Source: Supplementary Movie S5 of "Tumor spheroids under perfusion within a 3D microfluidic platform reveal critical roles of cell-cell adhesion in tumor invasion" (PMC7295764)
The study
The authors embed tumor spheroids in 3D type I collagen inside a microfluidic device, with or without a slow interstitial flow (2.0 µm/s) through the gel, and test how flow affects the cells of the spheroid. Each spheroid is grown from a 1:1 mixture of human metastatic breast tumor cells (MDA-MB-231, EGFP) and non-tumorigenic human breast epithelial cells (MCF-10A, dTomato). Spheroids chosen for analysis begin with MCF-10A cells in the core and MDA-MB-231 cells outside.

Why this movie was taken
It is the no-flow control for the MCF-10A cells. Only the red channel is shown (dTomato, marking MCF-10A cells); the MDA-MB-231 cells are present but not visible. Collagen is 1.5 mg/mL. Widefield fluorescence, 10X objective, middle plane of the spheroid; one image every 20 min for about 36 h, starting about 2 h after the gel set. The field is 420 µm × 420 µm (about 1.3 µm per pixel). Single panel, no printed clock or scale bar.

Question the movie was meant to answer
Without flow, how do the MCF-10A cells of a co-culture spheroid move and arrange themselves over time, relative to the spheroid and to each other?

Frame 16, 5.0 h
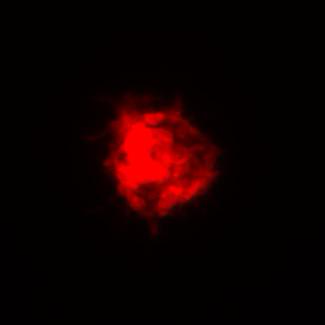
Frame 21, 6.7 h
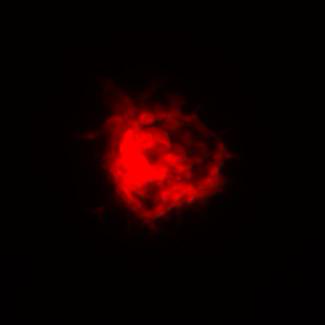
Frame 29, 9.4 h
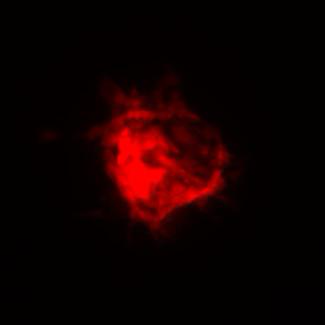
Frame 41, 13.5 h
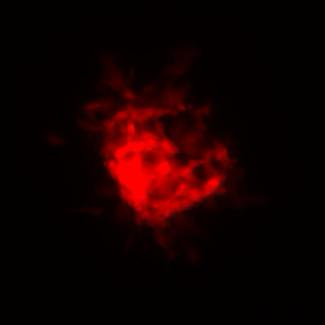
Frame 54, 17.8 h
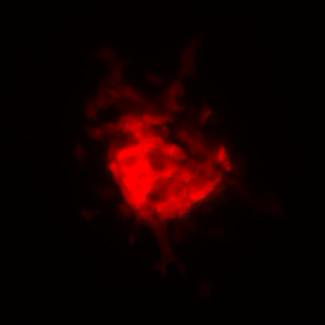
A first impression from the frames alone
The enclosing MCF-10A rim opens as the longest upper process grows beside it. Frames: a thin arc closes around the dTomato-poor domain by about 10-11 h. Its upper part fades at 12-13.5 h. Over the same hours the upper process on the shoulder side lengthens from a faint tag to about 100 µm (12-15 h). The domain stays open to the medium side for the rest of the movie. The notes describe the rim breaking and the strand growing but do not connect them. Inference: rim cells may peel off and feed the strand, or an MDA-MB-231 group may push out through the arc and open a track that MCF-10A cells follow. Established: invasive cells can remodel collagen into tracks that less invasive cells use. This is a single coincidence, and cells leaving the focal plane could fade the arc.

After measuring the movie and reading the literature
Ring of epithelial cells opens as strands grow
In one clump of mixed normal-like and cancer breast cells, a thin arc of normal-like cells came apart at about 12-15 hours while a nearby strand of the same cells lengthened, but the strand had begun earlier and strands in three other directions grew where no arc broke, so the timing does not show that one caused the other.

What is missing comes first. The tumor-cell channel of this spheroid was not released: stage jitter matches between channels of one acquisition but not between S5 and S3 or S1. There are no z-stacks and no nuclear tracks. Cause and mechanism are therefore untested, and the one angular-link test that could be run found none.

What is seen, in 1 spheroid: MCF-10A cells stay mostly together but send strands into collagen. By about 10 h a dim pocket on the upper right is bounded by a thin red arc. Ridge detection finds the arc at all tested angles in frames 33-37 and 40% at frame 40 (about 13 h). It rebounds to 80% at frame 42, then stays incomplete to frame 69; the lasting loss is on the side rather than the top. Mean arc signal drops little (23.7 to 20.7). The nearby strand measures 65 µm at frame 36 and 101-102 µm at frames 46-48. Fine detail elsewhere is steady and total signal does not fall, so field-wide defocus or bleaching is not the cause. A local shift out of plane remains possible.

The link is weak. The strand was growing while the arc was largely closed (49 to 65 µm, frames 26-36), so opening is not needed for it to start. Strands in the other three directions also lengthen, with no arc breaking beside them, although the rightmost is faint and threshold-dependent. Sector counts show concurrent growth, not a burst. In favour of a link, arc loss and strand growth both quicken at frames 36-38, and a bright cell-sized lump moves outward at the strand foot. Upper-arc signal does not fall, so transfer of cells is suggested, not shown.

S1, the only other no-flow spheroid with red visible, gives one loose match: a red rim patch dims at frames 33-42 as an MCF-10A cell leaves beside it, with EGFP cells alongside and none seen crossing. But that patch had brightened just before and only returns to its earlier level, and S1's lower strand grows from an intact rim.

The paper describes no-flow MCF-10A cells as mostly retained and collectively moving; Figs 2-5 and the supplement text do not show this event. Supplementary images could not be viewed. Less invasive cells in strands from mixed spheroids are known.

Verdict: a real local event, most likely part of general spreading, perhaps with some arc cells joining the strand. Low interest. Two-colour confocal stacks over 11-16 h in many spheroids would decide it.

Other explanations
1. Arc cells peel off and feed the strand (about 0.25; could act together with the main reading). 1 candidate event in S5, 1 loose one in S1. For: peak and outward lump at the strand foot; strand-base signal 23 to 53; in S1, rim-box red 95.6 to 49.8 while red above it rises 8.3 to 26.9, frames 33-45, and edge -20/-14 with outgrowth +36/+38 µm at 280-290 deg. Against: the strand began first; its base is beside the gap, not in it; upper-arc mean does not fall (23.7 at frame 33, 28.3 at frame 42); in S1 the rim box was already 58.3 and 52.7 at frames 24-27, so its 'dimming' is the passage of a transient bright patch back to baseline, not loss of an established rim; S1 correlation swings from -0.31 to 0.37; another S1 strand (lower) grows from an intact rim.
2. MDA-MB-231 cells push out through the arc and open a track (about 0.05). Untested in S5: the EGFP channel is missing, because jitter matches between channels of one acquisition (S1 0.87/0.46; S2-S6 0.99) but not S5-S3 or S5-S1 (-0.05 to 0.06). Against, in 1 S1 event: EGFP in the rim box is already falling (141 to 43, frames 24-39) and no crossing tumor cell is seen. For: EGFP cells had been at that spot earlier and lie beside the exit, so prior track-making is not excluded.
3. Arc left the focal plane (about 0.1). For: one plane, no z-stack; coverage rebounds. Against: stable detail elsewhere; right-hand node brightens 60 to 80, frames 33-45, more like retraction.

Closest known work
Nearest opened: PMC9343607 (keyword passages). Mixed 4T1/67NR spheroids in collagen sort, then invasive leaders let non-invasive cells follow; also MDA-MB-231 with Tks5-depleted MDA-MB-231. Same: mixed breast spheroid, collagen, less invasive cells in strands. Differs: leaders are the invasive cells, and no arc opening is described in the passages read. Left as new: only the local coincidence of an MCF-10A arc opening with growth of a neighbouring MCF-10A strand, in 1 spheroid.
Abstracts only: PMC9498339 and PMC10605924, breast or other cancer spheroids perforating an enclosing basement membrane or sending 30-100 µm protrusions through it; PMC5640679, fibroblasts pulling gaps in basement membrane. Same: an enclosure opens as invasion starts. Differs: a matrix layer, not a ring of cells.
From memory, a lead only: malignant cells leading epithelial invasion in MDA-MB-231/MCF-10A spheroids (Carey and colleagues, 2013); title search did not return it.

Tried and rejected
S3 as the missing EGFP channel: jitter does not match. High-pass image correlation to match movies: uninformative, as S1's own two channels correlate only 0.10-0.23. Radial maximum for arc brightness: contaminated by pocket signal and showing only a weak fall (for example 50 to 25, frames 32-42, -45 to -30 deg; 36 to 40 to 42 to 38 style flatness above -60 deg), so replaced by ridge prominence. Mean arc signal as evidence of mass loss: does not show it. All-sector correlation: no link in S5, inconsistent in S1, no planted positive control. A spheroid-wide burst of growth at frames 33-48: not supported by sector counts. Global defocus and bleaching: not supported.

